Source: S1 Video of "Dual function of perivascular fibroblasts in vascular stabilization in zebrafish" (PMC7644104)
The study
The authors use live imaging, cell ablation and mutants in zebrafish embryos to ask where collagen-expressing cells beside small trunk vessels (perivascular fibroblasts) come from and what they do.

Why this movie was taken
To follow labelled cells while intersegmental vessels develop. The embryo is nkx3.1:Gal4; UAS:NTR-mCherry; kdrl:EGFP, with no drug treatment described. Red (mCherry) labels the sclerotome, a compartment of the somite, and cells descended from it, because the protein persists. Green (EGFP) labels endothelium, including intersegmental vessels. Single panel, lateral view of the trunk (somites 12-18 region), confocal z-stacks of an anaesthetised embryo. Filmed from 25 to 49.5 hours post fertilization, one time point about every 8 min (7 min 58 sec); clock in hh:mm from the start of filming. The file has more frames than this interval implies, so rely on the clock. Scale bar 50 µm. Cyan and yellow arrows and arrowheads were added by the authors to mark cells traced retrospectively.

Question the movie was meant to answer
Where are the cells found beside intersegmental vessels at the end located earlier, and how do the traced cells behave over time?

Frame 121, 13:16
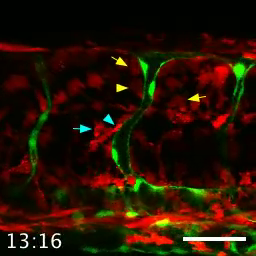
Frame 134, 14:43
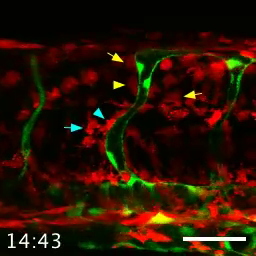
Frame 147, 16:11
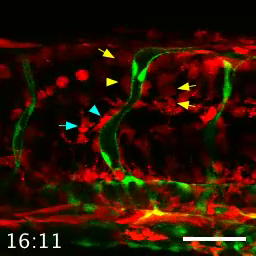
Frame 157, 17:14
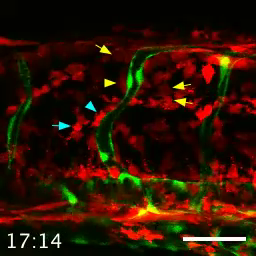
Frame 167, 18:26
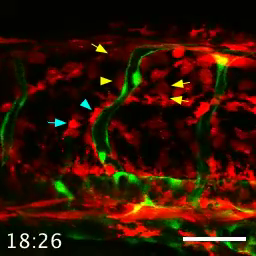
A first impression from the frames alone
A sprout with no clear aortic root hollows along most of its length within about one time point. Seen: the sprout is a slender solid column at 14:43 (solid until 14:59 in the notes). By 15:15 it has paired kdrl:EGFP walls in both dorsal and lower stretches, while its base is only a thin tapering leg. Known: intersegmental lumens often inflate under blood pressure from the aorta. Inference: opening this fast and this far without a visible root suggests fluid arriving by a hidden dorsal or deep link, or pre-made cell-autonomous compartments merging at once. The column may have been closed but already pre-assembled.

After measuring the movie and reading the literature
A stalled vessel sprout opens within eight minutes
In one zebrafish embryo, a thin vessel sprout hanging on a narrow stalk became two-walled along two long stretches between two pictures eight minutes apart; where the fluid came from could not be tested.

What could not be tested comes first. There is one vessel, no tracer, no junction marker and no depth information, so the source of the fluid is inference.

Intersegmental vessels grow from the aorta as cords of endothelial cells and become tubes when internal spaces join and blood pressure widens them. The middle vessel here is a laggard. It starts with two basal legs, loses one by about frames 105-110, and is left on a thin strand running into blurred axial signal.

The opening is real. The sprout is narrow at 14:59 and two-walled at 15:07. Two-walled rows go from 5 to 50 of 110, the largest of 53 steps at every threshold tried. Sharpness changes in the sprout alone and registration is steady, so focus, splicing or display is unlikely. The one neighbour measured opened in stages, ventral first, so one of two openings was abrupt.

The reader's picture needs narrowing. Fewer than half the rows show two walls, the bend does not, and one continuous tube is not resolved. Nor was the cord wholly solid: a small pocket sat near its lower end for over two hours and the dorsal tip had an earlier bulge.

At the opening, the leg brightened more than at any of 43 steps and then dimmed. I infer that cytoplasm was squeezed towards a base closed at that moment, which favours dorsal or hidden entry over flow up the leg. Three things speak against leaning on this. The leg recovered to its earlier level by frames 146-149. It had been brighter still at frames 112-118. And total sprout EGFP rose 6-9%, beyond its usual scatter, so redistribution is not proven. The dorsal contact lies outside the visible planes, and a deep basal or venous link remains possible.

The source paper says only that most ISVs lumenize around 30 hpf. Fig 2B shows panels at 14:03 and 17:30 without comment, and S2 Fig shows other embryos. The other two movies lack endothelial label.

PMC4610218 already describes ISV lumens inflating from one or both sides under plasma pressure and refilling from the top; PMC6737902 describes ISVs on a thin aortic link whose lumens collapse and reconnect. This is a well-timed single example of a known kind. Only its timing and the transient leg brightening were not found in print.

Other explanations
(1) Filling through the leg or a venous secondary sprout just outside the planes (sub-case of pressure opening): FOR, the leg runs into a blurred axial blob and ISVs of this age often have three-way connections; AGAINST, the leg shows no two walls at opening and its EGFP rises. About 0.3 overall. (2) Re-inflation of a collapsed lumen: FOR, earlier pockets and dorsal bulge, and published collapse and reconnection; AGAINST, no earlier full lumen seen in this vessel. A version of the best explanation, about 0.3 within it. (3) Cell-autonomous pockets merging without outside fluid: FOR, pockets precede opening; AGAINST, widening by up to half in 8 min. Cannot be excluded without tracer; about 0.17. (4) End of a mitosis that blocked the lumen: FOR, lumen return after mitosis is published; AGAINST, no rounding or division seen in the frames before. About 0.05. (5) Focus, splice or display artefact: AGAINST, neighbour, red channel and registration steady and walls persist; the small rise in total EGFP is weakly for it. About 0.04.

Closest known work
Nearest: PMC4610218 (opened, passages read): ISV stalk-cell lumens are inflated from one or both sides under plasma pressure, collapse on a local pressure drop, retract at the bottom and expand from the top, and re-inflate immediately after mitosis. Same: fast opening, possible dorsal entry, displaced cell contents. Differs: tied to dividing cells. PMC6737902 (opened): regressing primary ISVs show only a thin membrane link to the aorta, lumen collapse and reconnection, or detachment; 25% (3/12) of future venous and 11% (1/9) of future arterial ISVs were lumenised throughout when the secondary sprout connected. Differs: no timed one-step opening in the passages read. PMC7603353 (opened): haemodynamic pressure drives lumen expansion and inverse blebs; differs in markers and question. Abstract only: PMC11564304, PMC8977097, PMC4401649. Left as new: only the timing in one thinly rooted vessel and the transient leg brightening.

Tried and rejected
Duplicate frame or splice (duplicates 131/132, 137/138, 143/144; the change is between unique frames 136 and 137). Focus jump. Whole-embryo pressure event from a neighbour drop: not reproduced after masking arrows. A visible DLAV bridge in high-gain averages: not found, but one out of plane is not excluded. Lasting emptying of the leg: rejected, it recovers. First profile script crashed. Widths in the 125-145 band after opening are not used because the trace locked on one wall. Threshold choice: result holds at four thresholds.

